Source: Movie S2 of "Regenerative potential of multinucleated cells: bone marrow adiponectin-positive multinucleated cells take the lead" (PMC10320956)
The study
The authors isolate large multinucleated cells (LMCs) from mouse bone marrow, watch them in culture, follow marrow sections after whole-body X-irradiation, and transplant LMCs into marrow-ablated mice.

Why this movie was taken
It is part of the basic description of LMCs in the first hours after isolation. Marrow cells were size-filtered between 100 and 20 µm strainers and cultured at low density. Smaller mononucleated cells can also be present. The mice are probably normal C57BL/6, but this is not stated for this movie. The view is a single grey transmitted-light panel from an inverted microscope, with no fluorescent marker, so nuclei are not stained. The movie opens with a title card. A red arrowhead is added by the authors to point at the event of interest. A clock is printed at lower left, apparently hours:minutes:seconds, reading 00:35:00 in the last frame. Frame interval and scale are not given.

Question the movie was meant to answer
How do LMCs, and in particular their borders, behave over time in early culture?

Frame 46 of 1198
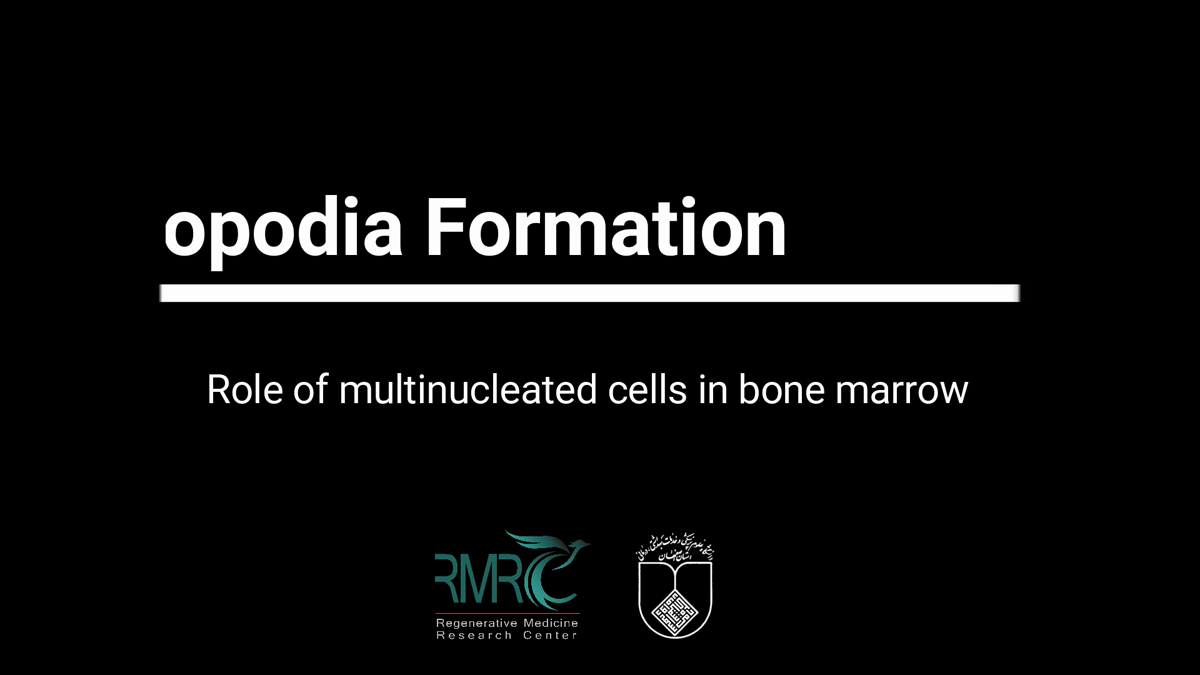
Large multinucleated cells (LMCs) from mouse marrow, recently removed from their tissue, are the subject here, but no cell is in view yet, so their state cannot be judged. The familiar giants of marrow are megakaryocytes, which enlarge by replicating DNA without dividing and usually keep one lobed nucleus, and osteoclasts, which form when monocyte-lineage precursors fuse. Size filtering would enrich for either, as well as for cell clumps, and without a nuclear stain this movie alone will not settle identity.

In other animal cells, a border is shaped by the actin cortex beneath the membrane. Branched actin pushes out broad sheets or lobes, bundled actin extends thin filopodia, and myosin-driven pressure can lift the membrane off the cortex as a rounded bleb. Such protrusions let a cell probe, attach, spread or crawl, whereas blebbing may also signal isolation stress or dying.

The experiment asks what LMC borders do in the first hours of culture. The partly revealed title, "...opodia Formation", announces protrusions, but the missing prefix leaves their type open. Useful tests will be whether the border extends and retracts repeatedly, whether extensions are thin, broad or rounded, and whether they touch smaller neighbours.

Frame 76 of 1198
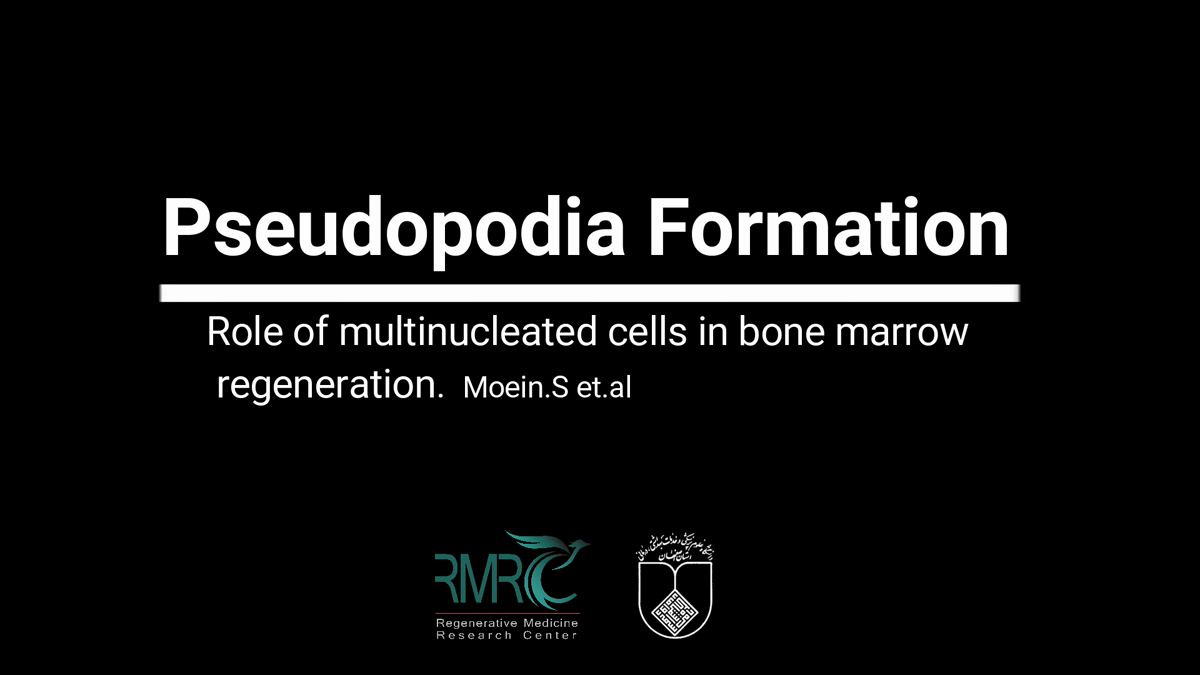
No LMC has come into view yet, so nothing about its border can be judged, but the completed title now names the behaviour the authors report: pseudopodia, within a study of marrow regeneration. That is their interpretation, still to be tested against the cells.

A pseudopod is a broad, cytoplasm-filled extension. In other motile cells, such as amoebae and leukocytes, Arp2/3-branched actin pushes it outward, or pressure from myosin contraction drives cytoplasm into it, and it then either adheres and pulls the cell along or is withdrawn. The term therefore makes thin filopodia a less likely subject, but it does not exclude blebs, which can look similar in unlabelled transmitted light. A bleb would typically balloon out smooth and round within seconds to a minute and then shrink back, whereas an actin-driven pseudopod would usually advance more slowly, with an irregular or flattened edge. Megakaryocytes also extend long proplatelets, usually over hours, so extension speed will help separate these possibilities.

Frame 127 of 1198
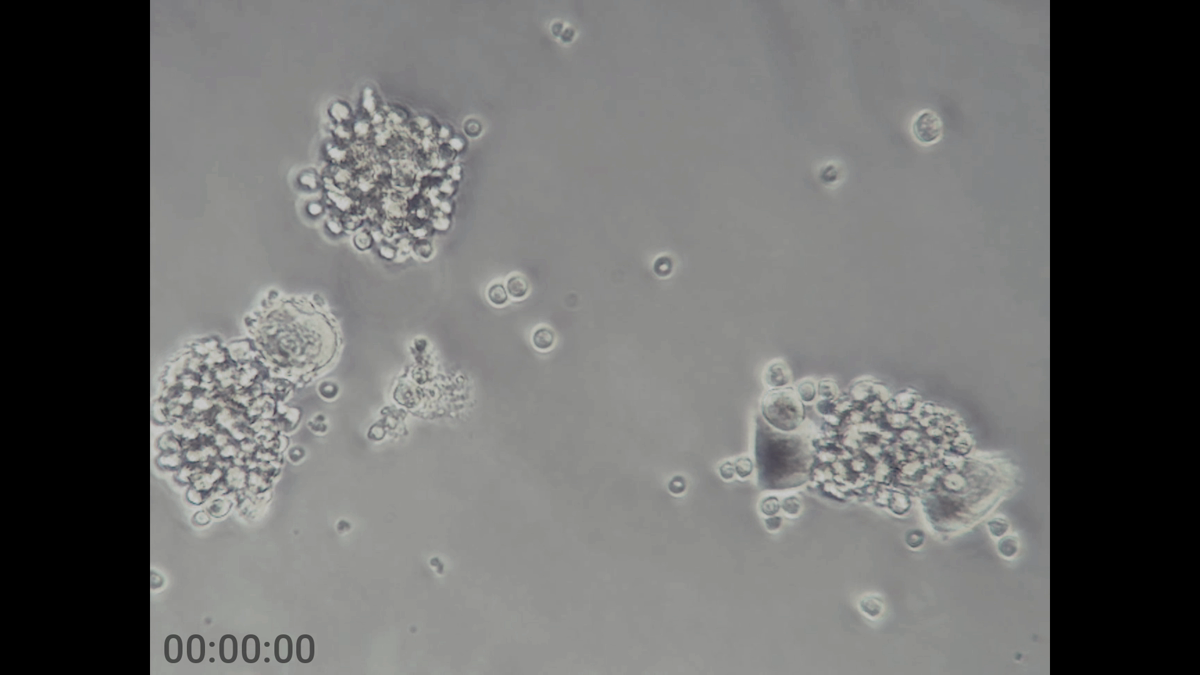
The marrow sample is now in view at clock zero, and it holds structures of several kinds, so not every large body need be one multinucleated cell. Three mulberry-like masses are built of many rounded units, and several at their edges have complete outlines and about the size of the free small cells. That fits marrow cells still held together by adhesion or residual matrix, although a giant cell covered in blebs or attached cells could look similar. The right-hand mass also carries a straight-edged block at its inner end, with a separate rounded granular body seated on the block's upper corner.

The rounder body touching the left-hand mass is a better candidate for a single giant cell: a granular interior lies beside a clear crescent inside one continuous border, five to six small-cell diameters across, with a few knobs already on its upper rim. If the small cells are 7–10 µm, it is roughly 35–60 µm, within the 20–100 µm reported for megakaryocytes [PMC6494422]. Nearby, a paler, ragged granular body with small cells attached might be spreading or damaged.

This single time point cannot show whether any bulge is a pseudopod, so these borders serve as the baseline.

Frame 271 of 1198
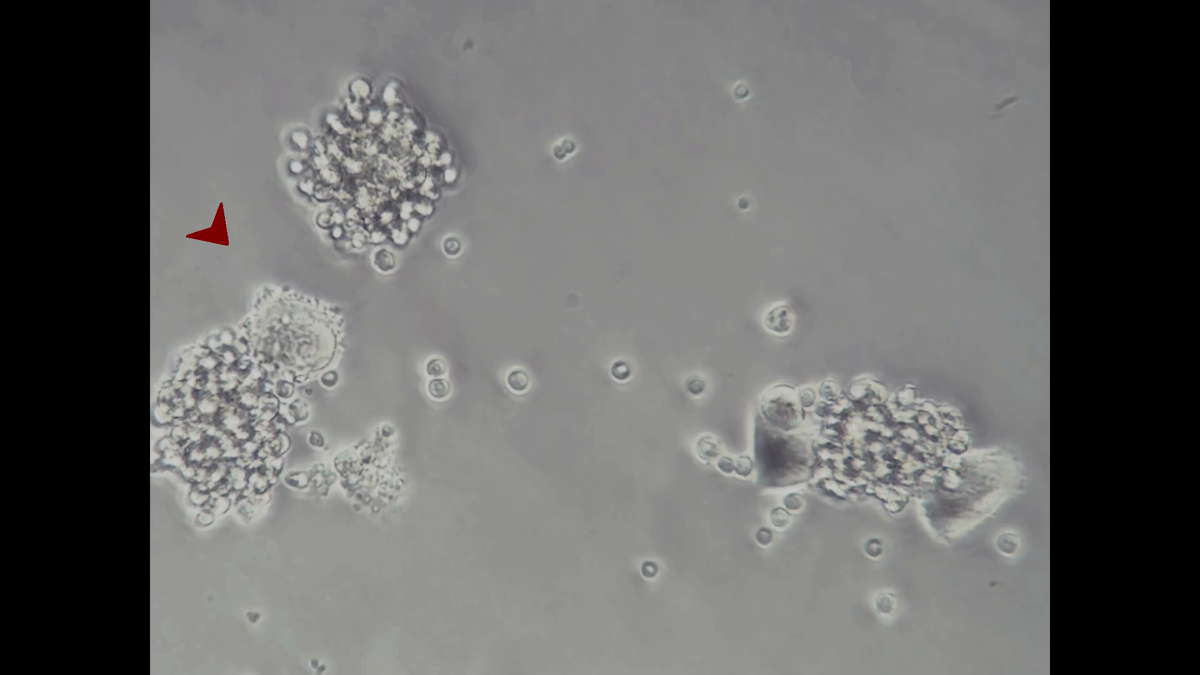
The probable giant cell is roughening its border and starting to push out one corner. At clock zero its upper rim already had a few knobs while the side along the clear crescent was smooth; small knobs then spread around the upper and free sides as a short, uneven fringe, and by the end the rounded upper outline has become angular, with its edge about a third of a small-cell diameter farther out. The authors' arrowhead lies beside this corner, so this is probably the behaviour they call pseudopodia. Local actin pushing or small blebs lifted by cortical contraction would both fit, as could early stress after isolation. If the clock runs evenly, this took just under five minutes.

Several bodies are still settling. The upper mass turns by about 20° in the first minute and a half and then nearly stops. The ragged body slides toward the left-hand mass and halts after about two minutes, probably carried by medium flow, since many free cells drift in a similar direction, and then caught. Contact does not yet show active recruitment or fusion.

At the left-hand mass's free edge, a granular small cell comes into view behind a bright knob.

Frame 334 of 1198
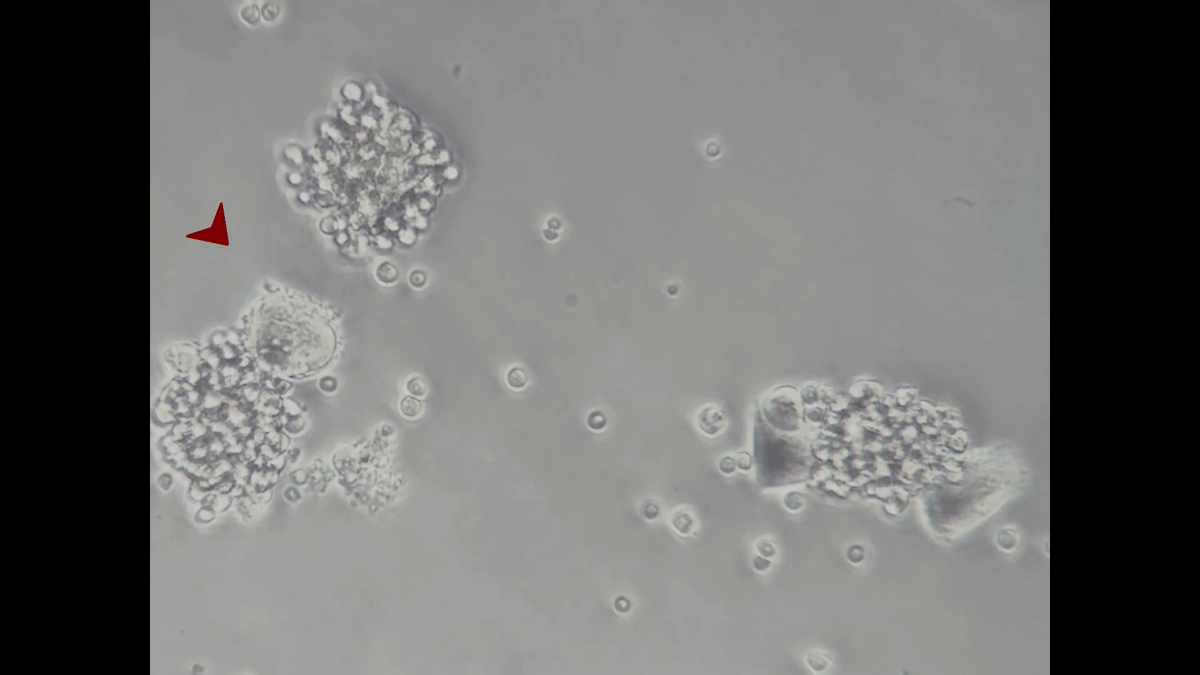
The left-hand mass pushes out a pale granular lobe on the flank beside the probable giant cell. That flank was only a low, rough shoulder at first; over about the last minute a notch forms on each side and the lobe stands out, wider than a small cell. A bleb or pressure-driven pseudopod would fit, as would a cell shifting outward in a clump; its rough rather than glassy outline makes a simple bleb less certain.

The giant cell keeps its rough border, and one knob now stands on a distinct upper corner. A fringe lasting this long suggests ongoing cortical activity, although individual knobs cannot be followed well enough to tell actin-driven protrusions from repeated blebbing. The five-minute clock reading makes this interval about two minutes.

The free cells keep drifting together, roughly toward the left-hand mass and downward, as expected for passive transport. At the right-hand mass, a granular cell separates from a small pair and joins this drift, while the pair stays in place, so some contacts are loose and others hold. The ragged body stays put as free cells pass, so it has probably snagged or attached. Being held is not evidence of active recruitment or fusion.

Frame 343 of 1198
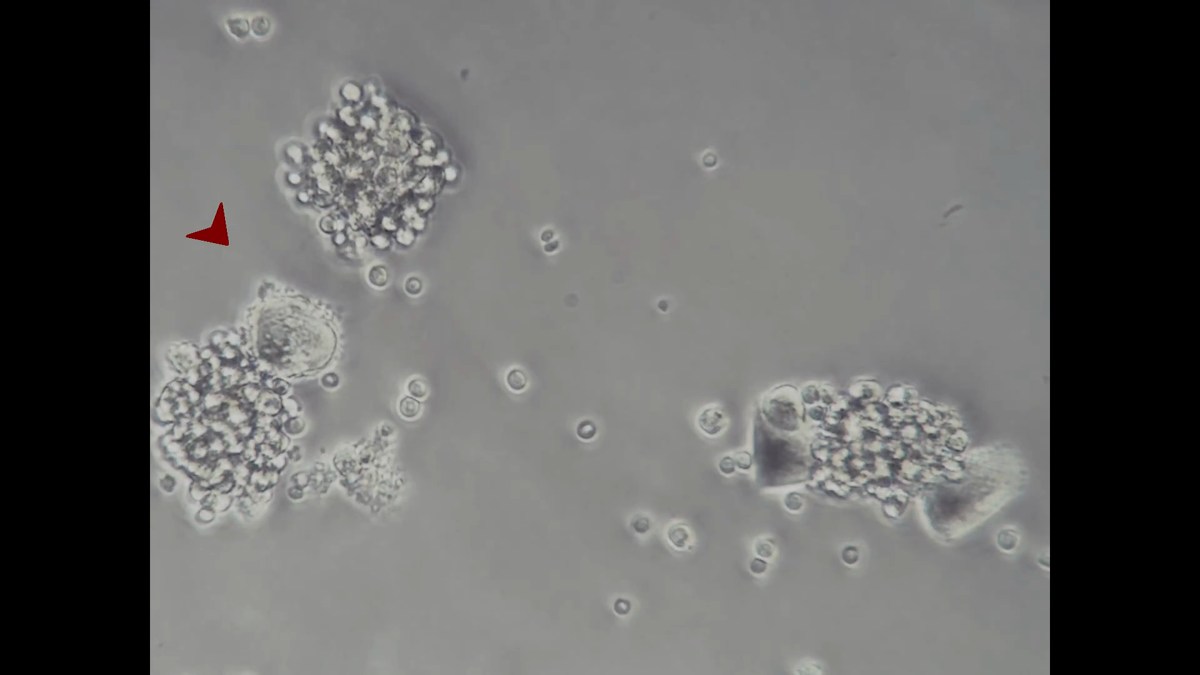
The probable giant cell is holding its rough border rather than spreading. The short projection at its upper edge becomes slightly more distinct but stays in place, and the surrounding fringe persists without any broad lobe advancing. If the clock runs evenly, this interval is only about 18 seconds, long enough for a bleb to swell or start collapsing. The projection's persistence therefore mildly favours an actin-supported protrusion, though a stalled bleb or a slight focus change could look the same.

Among the free cells, several continue drifting toward the left-hand masses, while a touching pair and a single cell near the ragged body barely move. Some cells have therefore probably settled or begun weak adhesion while others remain suspended, so the medium's flow cannot be judged from any one cell. The small cell beside the giant cell shifts only slightly, with no sign of capture or fusion.

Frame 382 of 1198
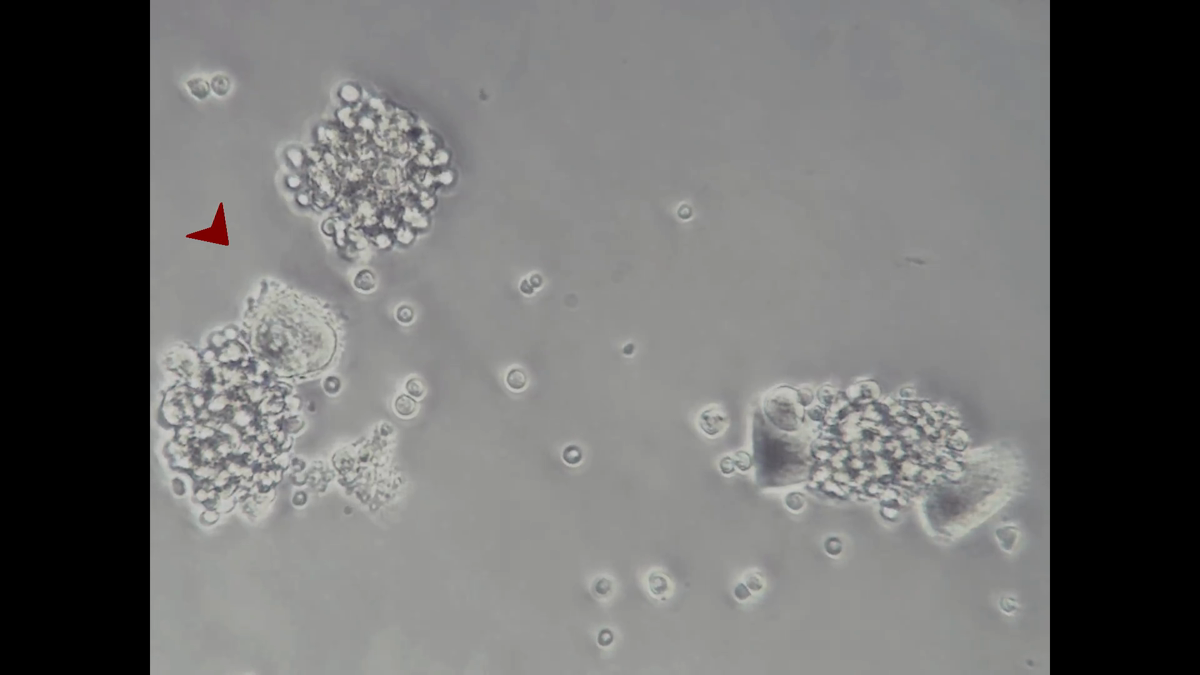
The probable giant cell keeps reworking its surface without spreading. The projection on its upper side now looks slimmer and more upright, and the fringe around the upper and free sides is more clearly made of separate short spikes. Because the smooth curved line around the clear crescent persists inside this fringe, the projections probably arise from a thin outer zone while the main cell body holds its shape. If the clock runs evenly, about 80 seconds have passed, longer than a typical bleb lasts. The slimmer, persistent outline therefore leans further toward actin-supported protrusions, although a slight focus change could sharpen it and repeated blebbing at one site is not excluded. None is yet a broad pseudopod.

Free cells continue drifting left and downward, and several touching pairs travel as units, so their contacts withstand this gentle flow. The single cells and pair beside the right-hand mass barely move, as does the small cell touching the giant, which shows no sign of engulfment or fusion.

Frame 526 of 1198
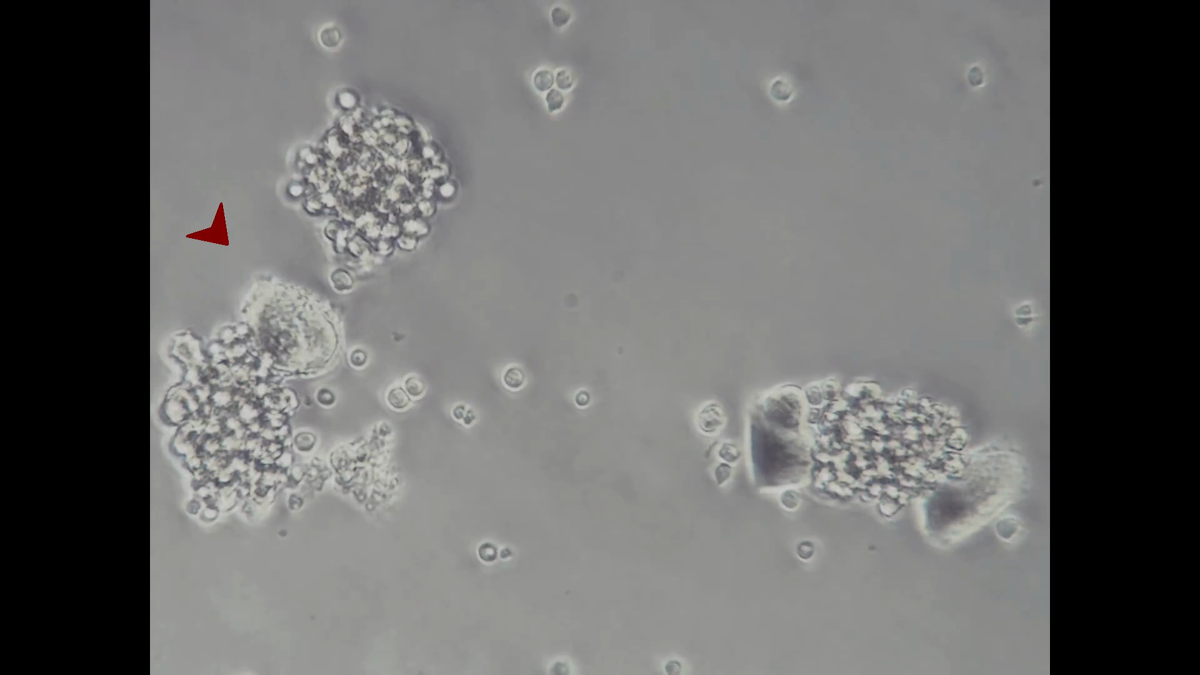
The probable giant cell is turning part of its spiky fringe into a broader advancing margin. The separate spikes on its upper side shorten into a lower, more even ruffled rim, yet the upper corner does not withdraw: over roughly five minutes, with 10:00 passing on the way, its edge moves out by about another third of a small-cell diameter and a pale zone opens behind it. The crescent on the free side holds its place, so this is local spreading, not drift or crawling. So slow and steady an advance fits actin assembly better than blebbing.

The mulberry-like masses also have changeable borders. Rounded units on the upper mass's left edge rearrange, and the left-hand mass's pale lobe grows outward beside a larger knob. At that mass's free edge, the granular small cell that had lain against it comes away whole until a narrow gap separates them. Shedding a complete cell favours a clump, or cells lodged in or on a larger body, over blebs alone for at least this unit.

A small cell slides along the upper mass's lower tip and then stays nearby, probably weakly attached. Other free cells keep drifting; no fusion is visible.

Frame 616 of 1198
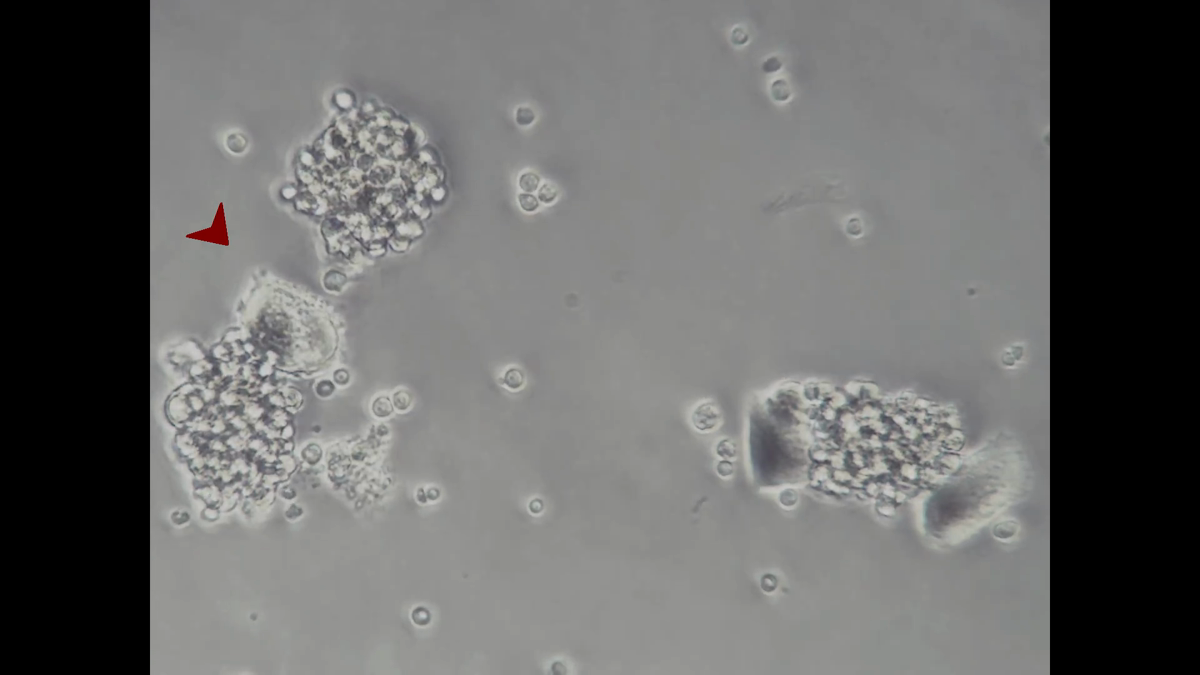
The probable giant cell keeps extending a broad margin at its upper corner. Over about three minutes, with 15:00 passing on the way, the pale peak moves out by another quarter to a third of a small-cell diameter, tipped by a small knob, and fine knobs remain along the adjoining free edge. The clear inner crescent holds its place, so the main body is not crawling. A slow advance in one direction over many minutes is better explained by actin assembly behind a thin margin than by a brief bleb.

The left-hand mass's pale lobe begins to shrink back, while the small cell that came off this mass's free edge lodges in the gap beside the ragged body. The upper mass keeps remodelling its surface: a small knob emerges beside the persistent round unit at its top, while its overall outline holds. Cells shifting within a clump or blebs on a giant cell remain possible for these units.

One small cell slips along the giant cell's side to meet another small cell, with no visible engulfment. The free trio turns as it drifts but stays together, suggesting real adhesion.

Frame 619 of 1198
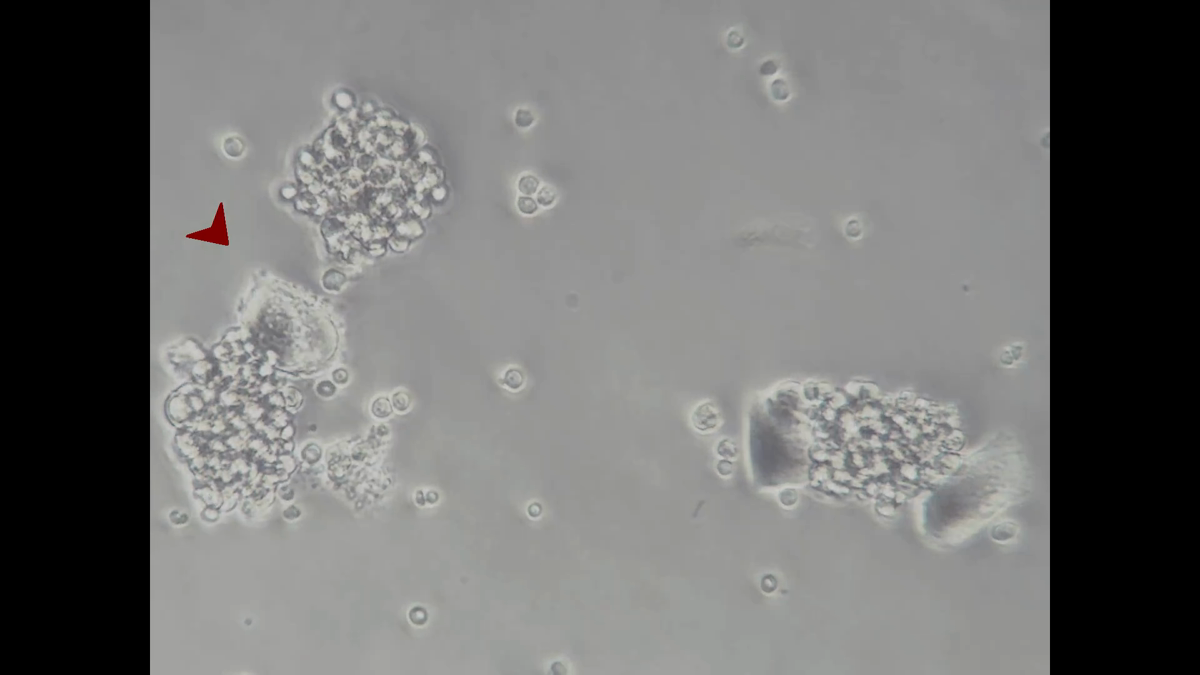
The probable giant cell does not visibly change its border in this interval, which lasts only about six seconds if the clock runs evenly. The pointed upper corner, its tip knob and the fine fringe all persist, as does the clear inner crescent. A bleb can swell noticeably in that time, so this peak is not in rapid expansion now. It could be an actin-supported protrusion or a slow or stalled bleb, and so short a pause cannot separate them. The mulberry-like masses also keep their main surface units.

Several free cells creep left or downward, while a blurred, out-of-focus strand travels much farther in the same general direction. The strand probably lies higher in the medium, where flow is faster than near the dish floor. This supports passive drift of the settled cells, with no sign of directed migration toward the giant cell. The small cells beside it shift slightly but are not engulfed or fused.

